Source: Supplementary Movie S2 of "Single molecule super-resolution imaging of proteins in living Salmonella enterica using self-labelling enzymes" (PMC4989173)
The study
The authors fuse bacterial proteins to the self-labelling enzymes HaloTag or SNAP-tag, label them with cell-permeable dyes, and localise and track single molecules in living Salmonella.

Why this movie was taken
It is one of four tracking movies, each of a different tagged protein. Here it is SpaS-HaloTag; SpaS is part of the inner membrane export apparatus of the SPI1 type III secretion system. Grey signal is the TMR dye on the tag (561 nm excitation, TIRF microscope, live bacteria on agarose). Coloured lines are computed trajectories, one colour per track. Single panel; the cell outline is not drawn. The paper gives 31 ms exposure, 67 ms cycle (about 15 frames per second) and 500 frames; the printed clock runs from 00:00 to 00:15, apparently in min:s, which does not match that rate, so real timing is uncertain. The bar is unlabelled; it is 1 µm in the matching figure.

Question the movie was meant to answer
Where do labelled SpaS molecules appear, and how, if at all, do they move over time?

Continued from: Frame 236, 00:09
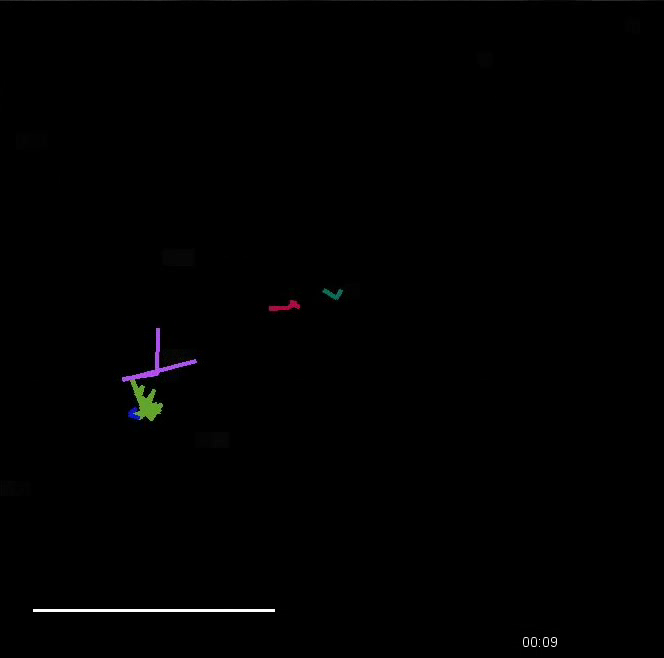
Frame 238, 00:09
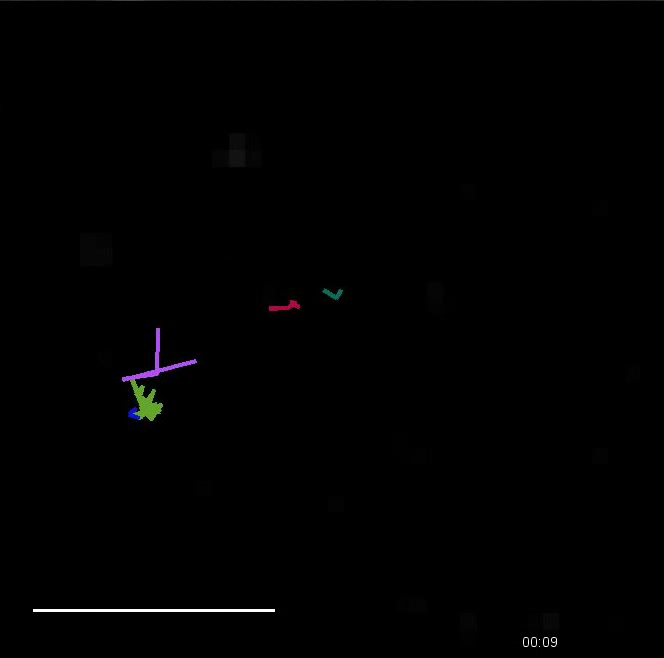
A SpaS copy near the left-hand site probably emits for just one view before going dark again, so at least one usable TMR dye seems to remain in this nearly bleached population. Its focus stands clearly above background, more than twice as bright as any sighting in the previous interval, just outside the old tracks and about 120 nm from the first track's centre if the bar is 1 µm. The dye may have blinked on and off or bleached, or SpaS may have diffused too fast to stay in focus.

A weak spot then appears about 1.1 µm away. If the views are roughly 67 ms apart, that is farther than a membrane protein would plausibly diffuse, so it is better read as another emitter or background than as the same SpaS.

Another appearance beside the old tracks strengthens the favoured-patch idea, but one view cannot distinguish an anchored SpaS from a passing one, and the tracks do not change.

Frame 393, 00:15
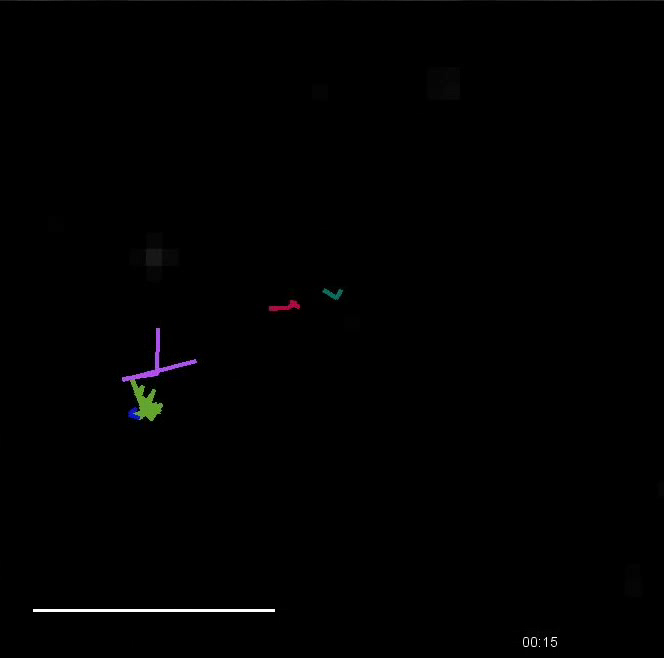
Labelled SpaS becomes invisible over this long interval, most likely because almost all the TMR has bleached; this says nothing about loss of the protein. The left-hand site glows a few last times late in 00:09. After that no focus stands out there for the rest of the recording, more than five clock seconds, and its share of the light falls to what its area alone would give. A brief focus follows at 00:10 above the mobile track. Later spots are scattered, both where SpaS was seen and well away from it, so most are probably background.

The weak spot in the last view lies about 300 nm above the mobile track, if the bar is 1 µm, and roughly 550 nm from the weak spot six clock seconds earlier. Nothing links the two, and neither can be assigned to SpaS with confidence.

The favoured patch thus outlasted the rest of the population, then went dark too, as expected once its last dyes bleached. No track has changed, so the tracked evidence on movement still comes from the early phase. There, some SpaS signal stayed within 50–170 nm while one track spanned about 310 nm, suggesting mixed mobility, perhaps held and unassembled copies. Short tracks and overlapping emitters leave anchoring in an export apparatus unproven.

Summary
SpaS is an inner membrane protein of the SPI1 export apparatus. In other work it helps switch which substrates the injectisome exports, and it joins SpaP, SpaQ and SpaR in a complex before entering the needle-complex base [PMC5158082]. A SpaS built into a finished machine should barely move, while one outside it should diffuse. Within clock 00:00, TMR-labelled SpaS forms separate foci about 2 µm apart at most, if the bar is 1 µm. Light at the left-hand site persists but brightens, splits and merges, so several copies probably overlap there. One track there stays within about 170 nm, while foci elsewhere shift or vanish from view to view. A second, short track appears in the middle. During 00:01 three more tracks are drawn: two short ones and one spanning about 310 nm. None changes after about 00:02. Total light falls to about 15% during 00:01, then single foci recur over the whole area until about 00:05. From then until late in 00:09 nearly all repeated sightings come from the left-hand site, which then goes dark too. This decline most likely reflects bleaching, not loss of SpaS.

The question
The movie answers partly. Labelled SpaS appears in discrete spots, most persistently at the left-hand site. Added together, the spots up to 00:05 fill an elongated area of about 2.0 by 0.8 µm, the shape of one bacterium, with that site at one end. It may therefore lie at or near a pole, but no outline confirms this. Mobility looks mixed: four tracks stay within about 50–170 nm, and one takes steps of about 150–300 nm. Held and freely diffusing SpaS would explain this. However, there are only five tracks, some very short. Overlapping emitters, blinking, wrong linking and the uncertain clock prevent a diffusion coefficient or proof of anchoring. The size scale is uncertain too, because the bars in the four companion movies cover different numbers of image pixels (about 13–18). After 00:02 there is recurrence but no tracked motion.

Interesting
1. Several SpaS copies probably share the left-hand patch early on, since its light repeatedly splits and merges. With about one SpaS thought to sit in each apparatus [PMC5158082], this could mean clustered injectisomes or a pool awaiting assembly. Moderately sure of several emitters, unsure of the cause. Test: sparser labelling plus a second-colour needle-complex base marker such as PrgH.

2. The mobile track passes within about 50 nm of the confined track's longest excursion, but more than a clock second later. It is therefore not one visible molecule escaping; a mobile SpaS may visit the patch, or the tracker may have linked neighbours. Low confidence. Test: longer tracks with a more photostable dye, compared with mutants unable to build the base or export apparatus; confined tracks should become rarer if assembly holds SpaS.

3. The left-hand patch outlasts the rest. At 00:06–00:08 about a quarter of views show a focus there, against at most one view for any equal area elsewhere. Freely mixing SpaS would spread its surviving dyes over the membrane, so retention or confinement is likely, though a fluorescent impurity or better TIRF illumination could contribute. Moderately sure of the recurrence, unsure of the cause. Test: repeat in fixed cells, where only dye recovery should persist, and in cells without SpaS-HaloTag, where an impurity would remain.

